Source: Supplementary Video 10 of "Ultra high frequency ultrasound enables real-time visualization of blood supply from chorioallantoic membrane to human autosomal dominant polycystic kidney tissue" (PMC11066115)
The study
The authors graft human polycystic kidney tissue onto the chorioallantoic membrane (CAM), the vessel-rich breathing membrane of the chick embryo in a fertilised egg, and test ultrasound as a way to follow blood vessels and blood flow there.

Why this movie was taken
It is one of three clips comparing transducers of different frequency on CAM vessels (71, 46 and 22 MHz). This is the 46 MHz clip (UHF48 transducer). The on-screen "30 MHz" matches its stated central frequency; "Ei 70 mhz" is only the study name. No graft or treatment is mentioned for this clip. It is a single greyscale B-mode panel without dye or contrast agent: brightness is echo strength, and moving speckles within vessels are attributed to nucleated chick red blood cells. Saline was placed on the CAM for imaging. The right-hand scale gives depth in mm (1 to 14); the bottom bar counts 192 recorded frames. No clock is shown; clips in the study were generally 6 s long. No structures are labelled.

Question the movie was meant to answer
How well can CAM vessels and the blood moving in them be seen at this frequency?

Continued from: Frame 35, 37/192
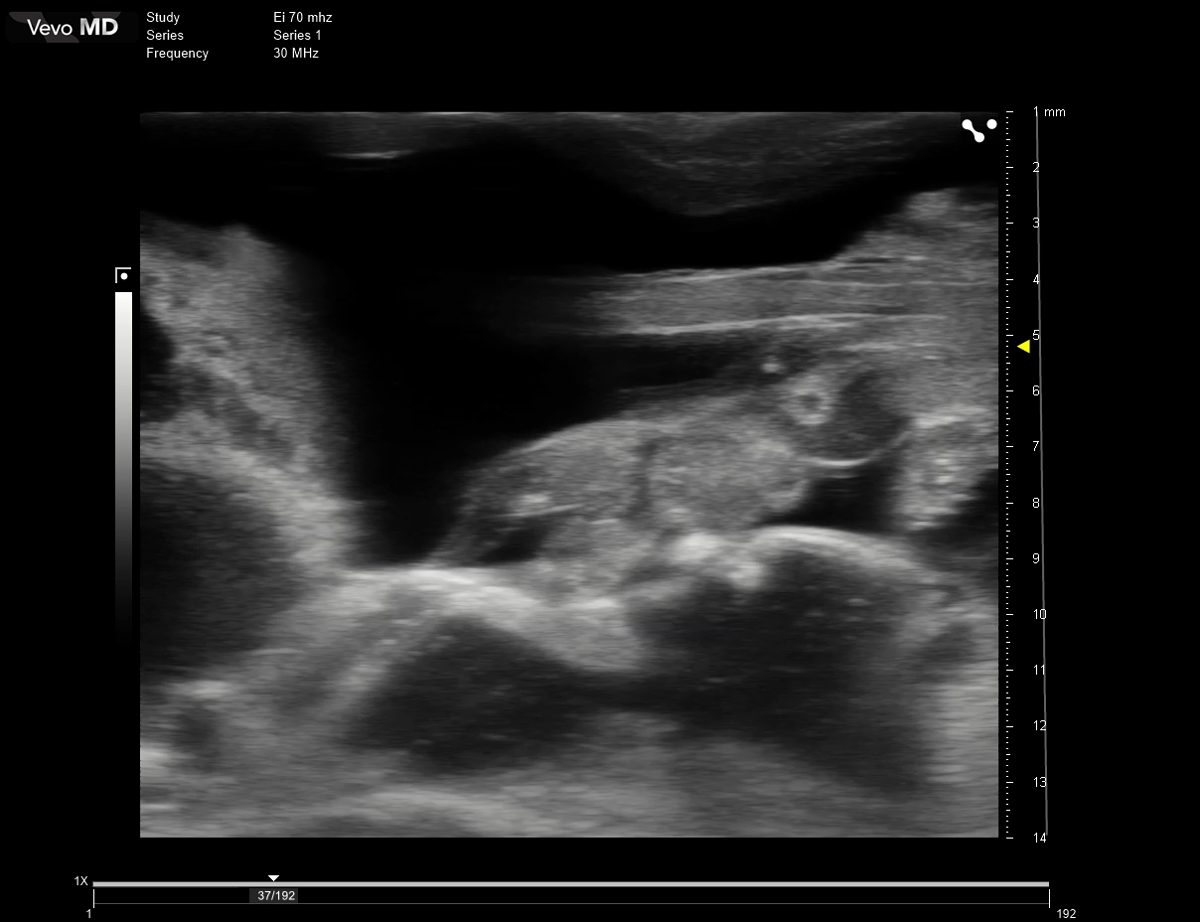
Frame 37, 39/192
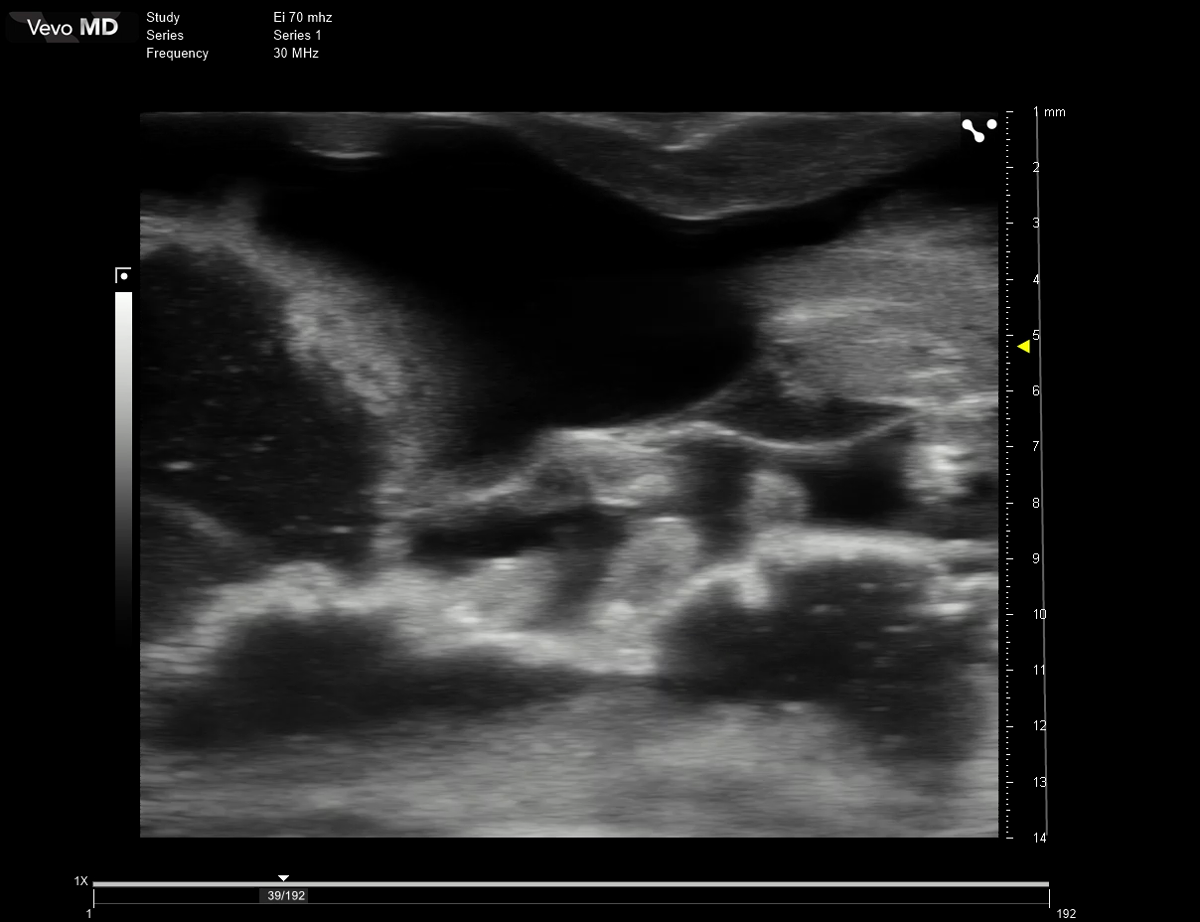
The embryo and its membranes are again being cut at a new level, mostly in the first of these two frames, while one side of the deep roof keeps its knob near 8.6 to 9 mm. That fits slicing better than rearrangement. The lobed embryonic mass and its small ring leave the section; in their place a thin, continuous membrane runs from the opposite wall to the blunt-ended tissue, with rounded tissue knobs and fluid beneath it. Amnion or allantois draped over yolk-sac folds is plausible.

The rounded, particle-filled compartment seen at the very start is back in view opposite, now as a cavity more than 5 mm deep, with scattered particles like those under the roof. I suggested an eye earlier; this view makes a yolk-sac pouch more likely, and the solid view at frame 13 was only its wall or a neighbouring part. Its thick wall has a mottled texture, possibly vessels or folded lining.

The CAM compartment shows two nested boundaries, near 1.6 and 2.9 mm, consistent with layered stroma or, less likely given its still speckle at the start, a large vessel's near and far walls. The slightly deeper outer boundary cannot be read as pulsation, and blood flow remains undemonstrated.

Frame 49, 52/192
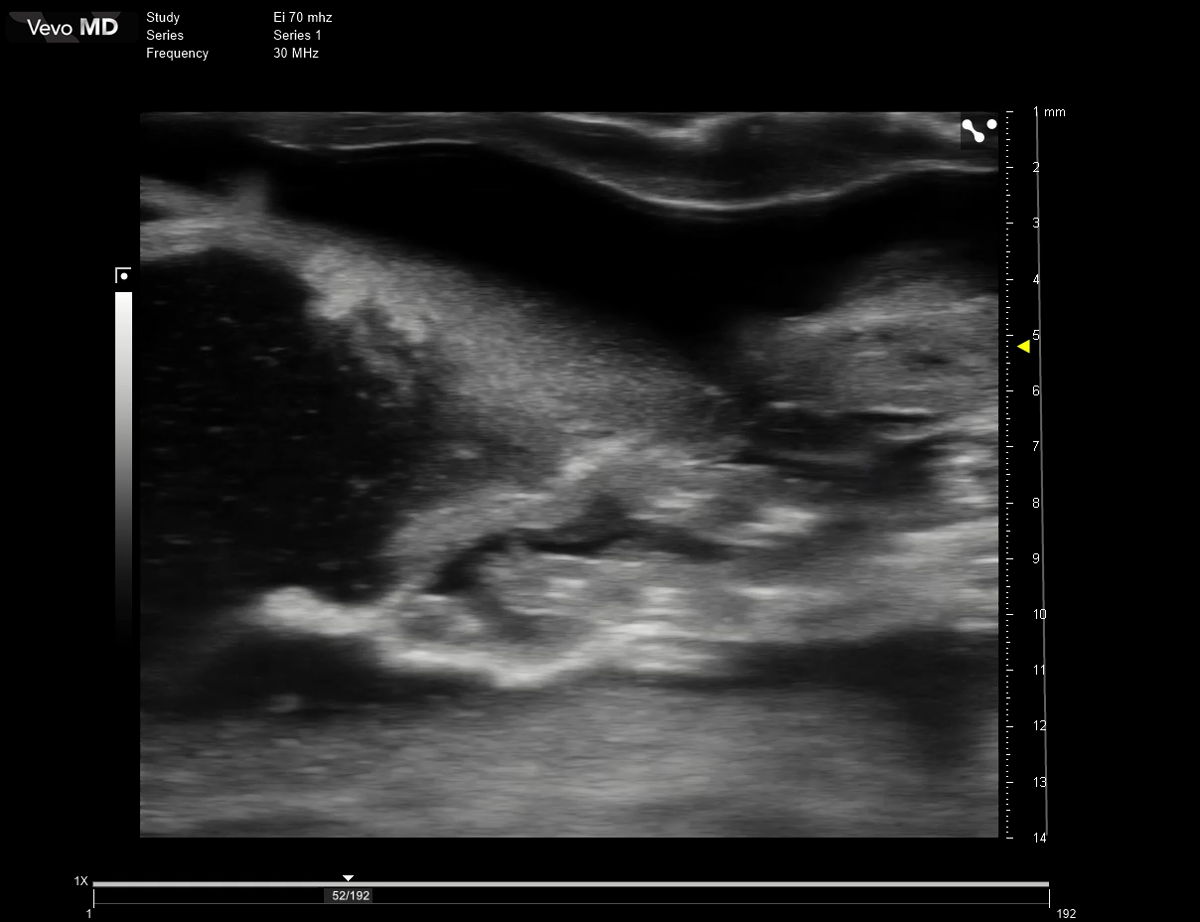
The embryo and its sacs pass through the imaging plane, partly come back, then move on. Over the first four recorded frames, the particle-filled sac's wall sharpens from a thick, hazy band to a thin one and the small ring reappears under the blunt tissue. By frame 49 the wall has thickened again and the ring is fading. Such a reversal fits a rocking plane or embryo; amniotic contraction could rock it, but a wall cannot plausibly grow and thin in about 0.2 s.

By frame 52 the sac wall slopes toward the embryonic tissue, its hazy face suggesting a grazing cut, and its inner lining looks ragged. Folded, absorptive yolk-sac lining would fit, strengthening yolk sac over head. The ring, enclosed in a membrane-bound fluid pocket, could be a gut loop or thick-walled vessel.

The CAM now appears as a continuous undulating sheet with darker, layered spaces inside, so its earlier lens shape need not be a single large vessel. Blood flow remains undemonstrated.

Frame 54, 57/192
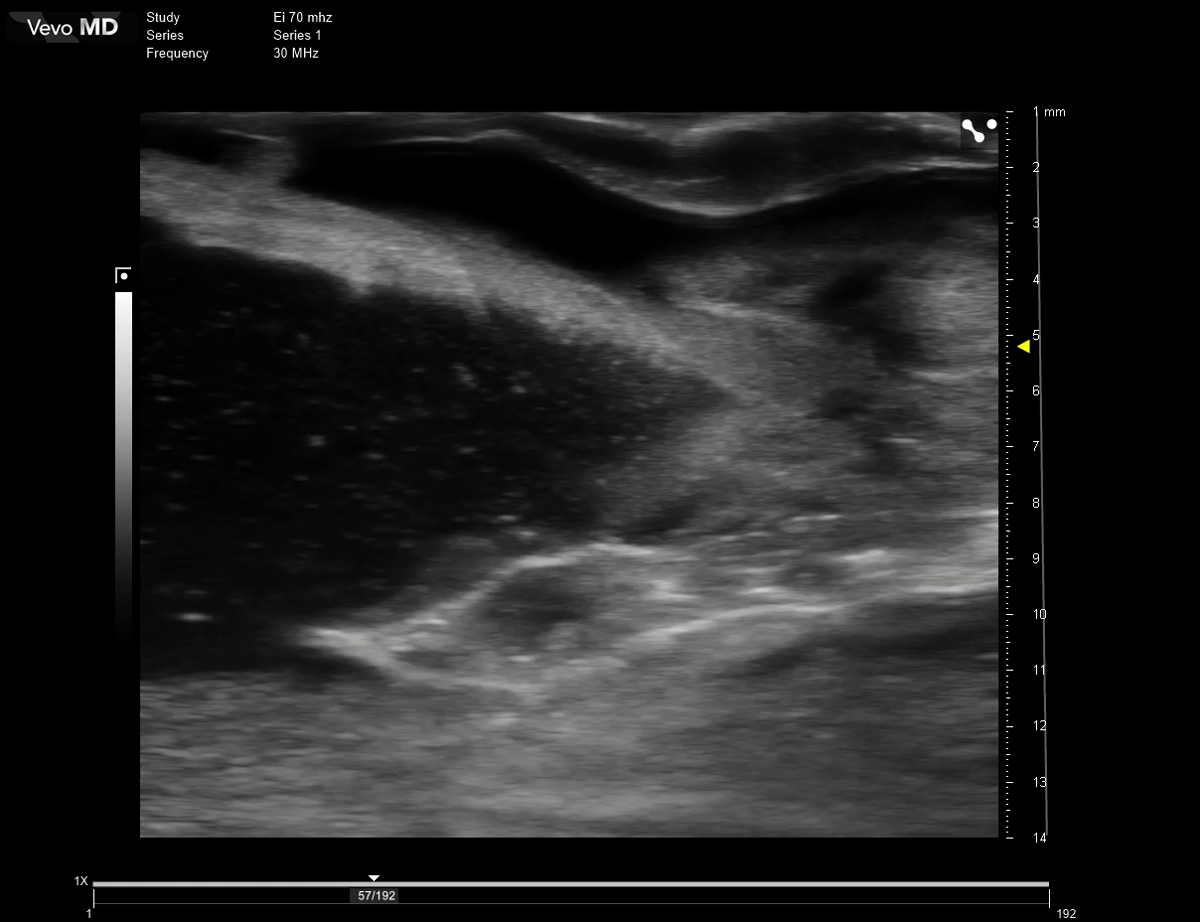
The particle-filled sac is now cut more squarely through its wall. From frame 52 to 54 the broad haze clears into a distinct layer, and by 57 the wall is a band of about 1 mm with the lumen ending in a wedge against the embryonic tissue. A real wall would not thin this fast, which supports my grazing-cut reading. Its ragged inner knobs also shrink, as expected if the section leaves the tallest folds of a yolk-sac lining.

While the wall and the tissue beside it keep changing, a conspicuous particle in the sac stays in place from 53 to 56 (within about 0.05 mm) and is gone by 57, when the section jumps. It is suspended rather than streaming over these 0.1 s, so yolk fits better than flowing blood.

Beneath the sac, the fluid cleft shrinks to a small pocket, then an oval, dark-centred body appears by 57, perhaps gut or a vessel. The CAM's lower boundary stays near 2.8 mm and its dark internal spaces sharpen, but they show no traceable moving speckle; CAM flow remains undemonstrated.

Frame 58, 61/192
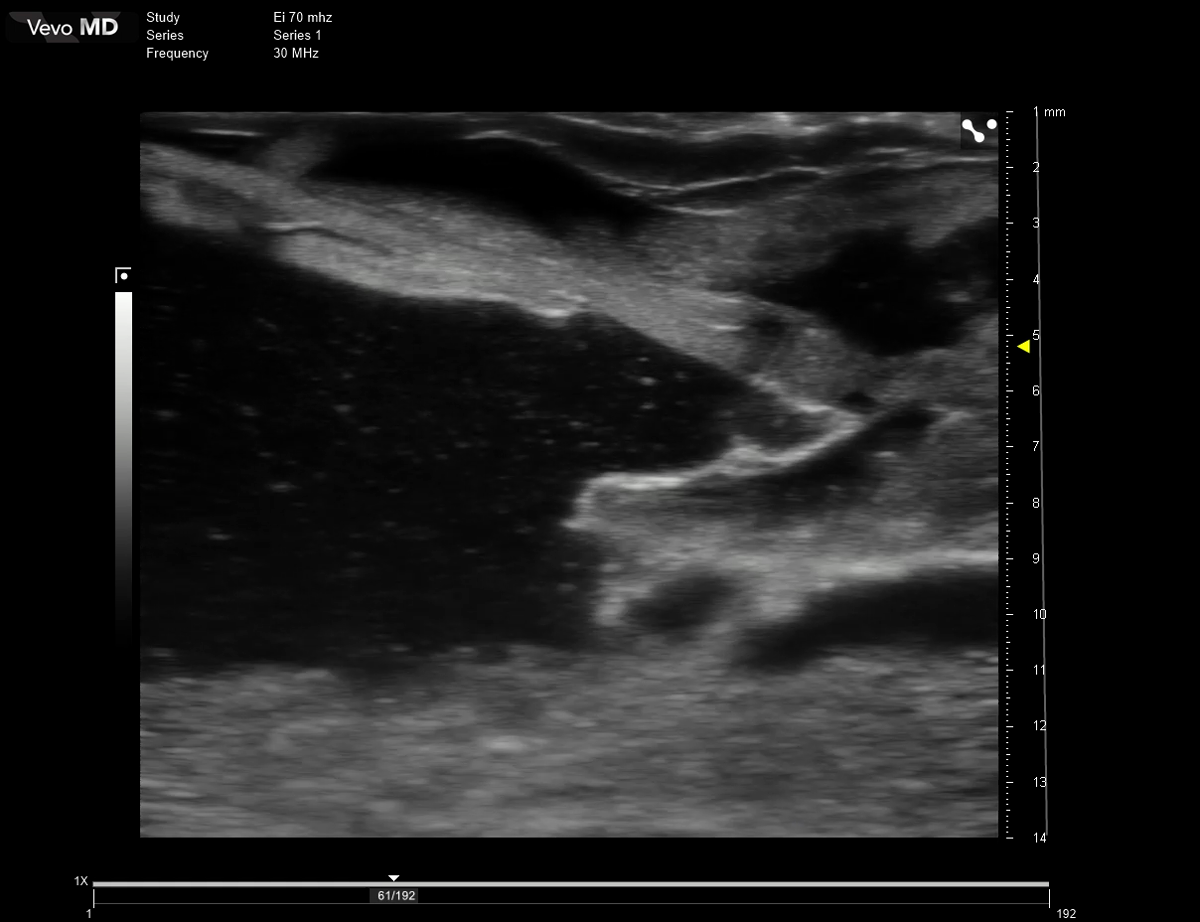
The particle-filled sac is cut through a deeper fold of its wall, and most of the change falls between recorded frames 57 and 60; the last two nearly match. Its hazy corner resolves into a narrow recess with a thin, bright lining that runs round the tip and onto a blunt shelf of tissue. So the wedge at frame 57 was a grazing cut, not the true end of the lumen. A continuous, infolded lining fits yolk sac, where folding is known to enlarge the absorptive surface.

Inside the shelf, a row of bright and dark patches shows briefly and then fades as the plane moves on; gut loops or segmented skeleton are guesses. The upper wall now measures nearer 1.5 mm, so my 1 mm thickness depended on the section. A small dark spot and a slit within it could be vessels cut across and lengthwise.

Fluid opens beneath the CAM, whose layers flatten into fine parallel sheets, but blood flow remains undemonstrated.

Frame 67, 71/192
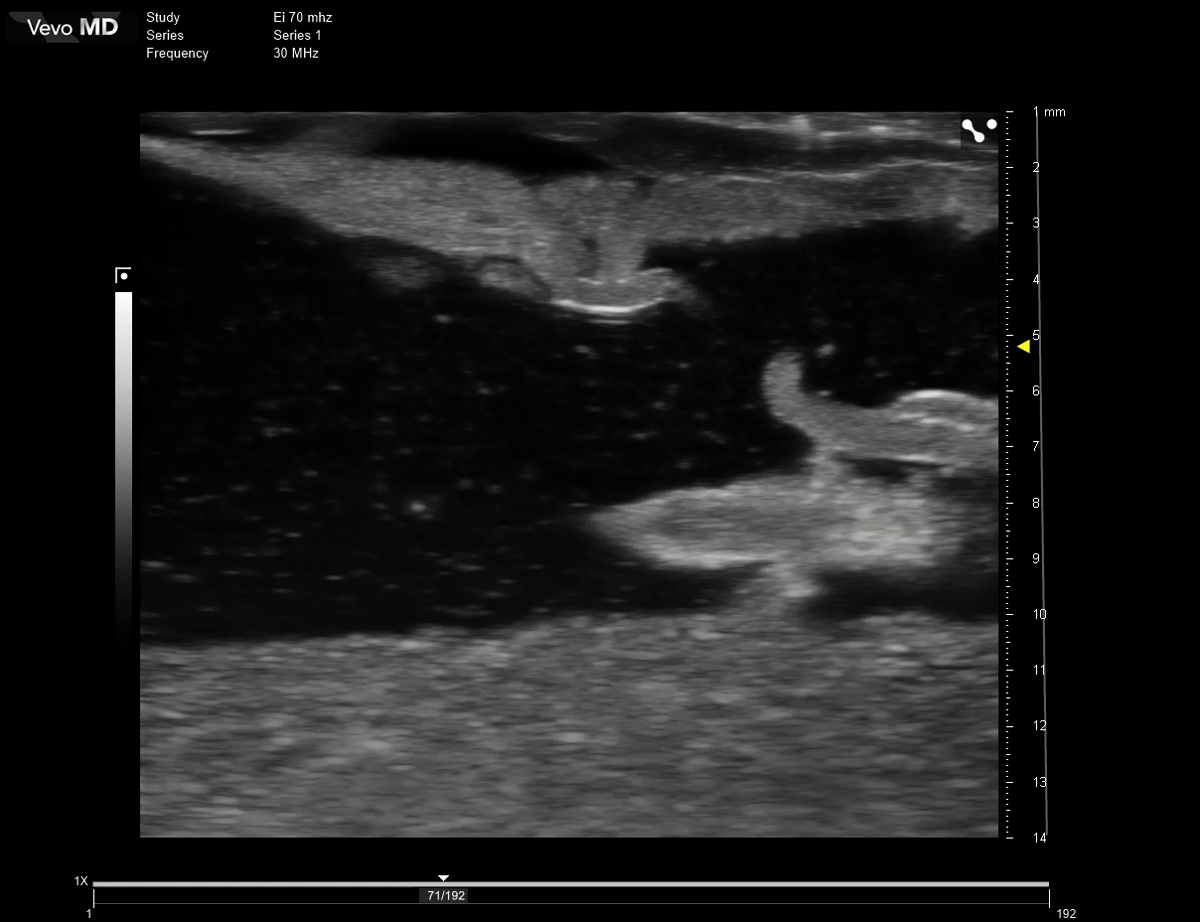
The wall that seemed to close off the particle-filled sac ends here in two free tissue tips, so the particle-bearing fluid is continuous across the gap. The separation starts by frame 64 and widens to over 1 mm by 71. A tear is unlikely: nearby folds change with it and nothing visibly recoils, so the section probably passes beyond the join. This corrects my reading at frame 61: that lining was not a complete boundary.

One tip becomes a curved finger about 0.7 mm wide on a parallel-sided band. A yolk-sac fold or septum would fit, but so might a small embryonic appendage. Below it, the pointed fold's fluid core fills with streaks, then solid speckle, as expected when the plane grazes its wall.

A bright particle beside the finger sinks about 0.3 mm from 66 to 71 (roughly 2 mm/s if the clip lasts 6 s), more than the finger itself moves, so the fluid here is drifting. Tissue under the CAM shows a dark slit, possibly a vessel, but blood flow remains undemonstrated.

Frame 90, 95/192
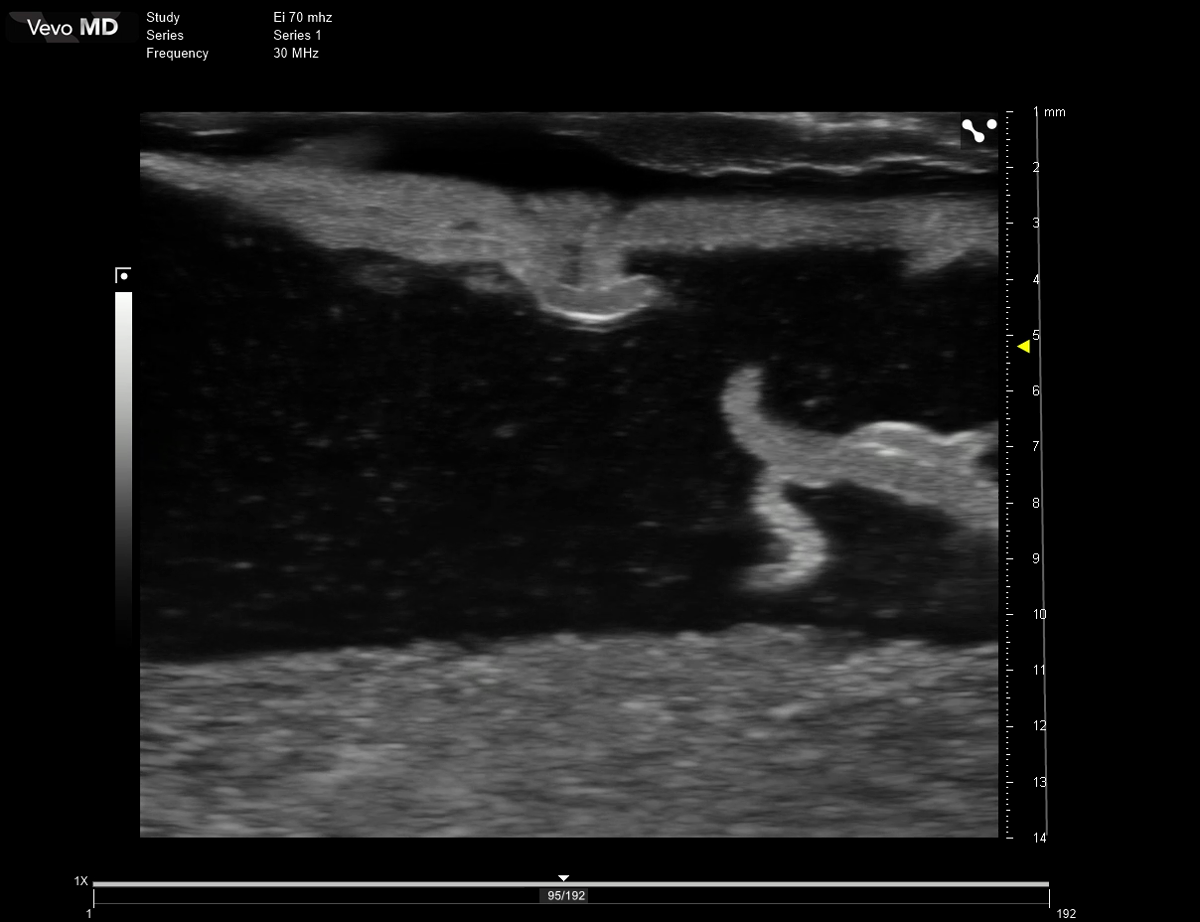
The particle-filled sac now shows a branched internal fold. The pointed mass fades almost completely by about frame 83, leaving the finger, the band and a thin wavy sheet joined at one point. Solid tissue cannot dissolve that fast, so the plane has probably passed beyond its edge. After 83 the branching pattern holds while the band thickens, another sign of resectioning. Thin branched folds projecting into yolk fit better than the embryonic appendage I allowed at frame 71; the vascularised, yolk-absorbing part of the chick yolk sac is known to carry villus-like folds (PMC4246430).

The particle beside the finger sinks about 0.8 mm toward the band by frame 86 and drifts as far sideways, roughly twice the shift of the finger, so the fluid moves partly on its own.

The superficial membrane, possibly the CAM itself, stays near 2 mm while the tissue below and the deep boundary both come to lie about 0.2 to 0.4 mm deeper, across a wider fluid gap. Paired dark slits persist in the stalk for about half a second. Speckle in and beside the larger one changes about three times as much between frames as in the surrounding wall. A vessel with moving blood would do this, but so would weak echoes or a drifting section, so it is only a candidate.

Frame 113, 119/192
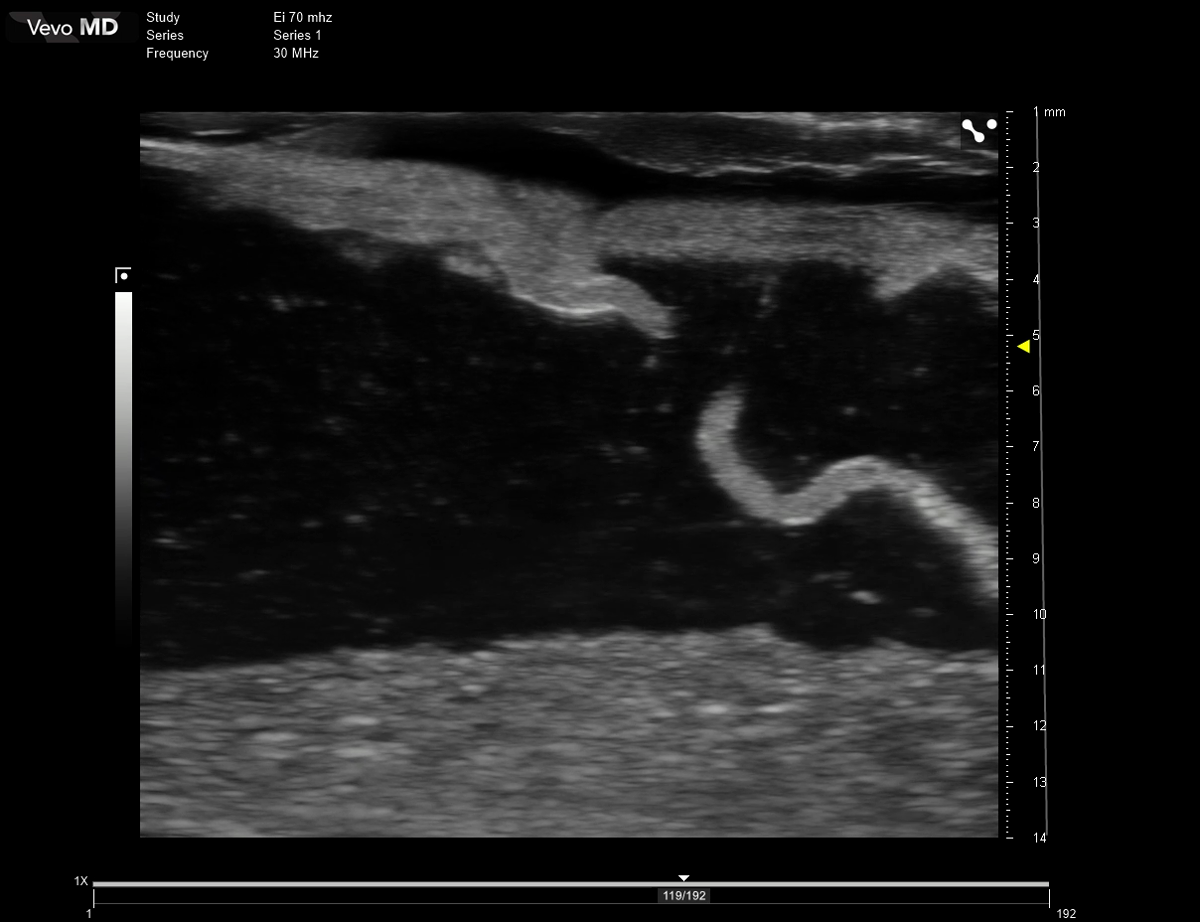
The sac's internal fold reads here as one thin, continuous sheet rather than a branched structure. Its hanging branch thickens until about frame 103, thins by 115 and is gone by 119, leaving an S-shaped sheet about 0.6 mm thick. Tissue cannot regress that fast, so the branch was probably a neighbouring pleat crossing the section. The stalk's ledge meanwhile lengthens into a flap of similar thickness, pointing at the finger across a gap that narrows from about 2.2 to 1.6 mm. These look like two cut edges of one pleated yolk-sac wall, supporting the unseen join suggested at frame 71.

What appears to be a single particle sinks about 1 mm from frame 95 to 111 (roughly 2 mm/s if the clip lasts 6 s) while the deep boundary stays near 10.3 mm. The finger tip also ends about 0.4 mm deeper, so the fluid and fold may really be moving, perhaps stirred by the embryo or membrane contractions.

The stalk's dark slits vanish, leaving their vessel identity unresolved and blood flow undemonstrated.

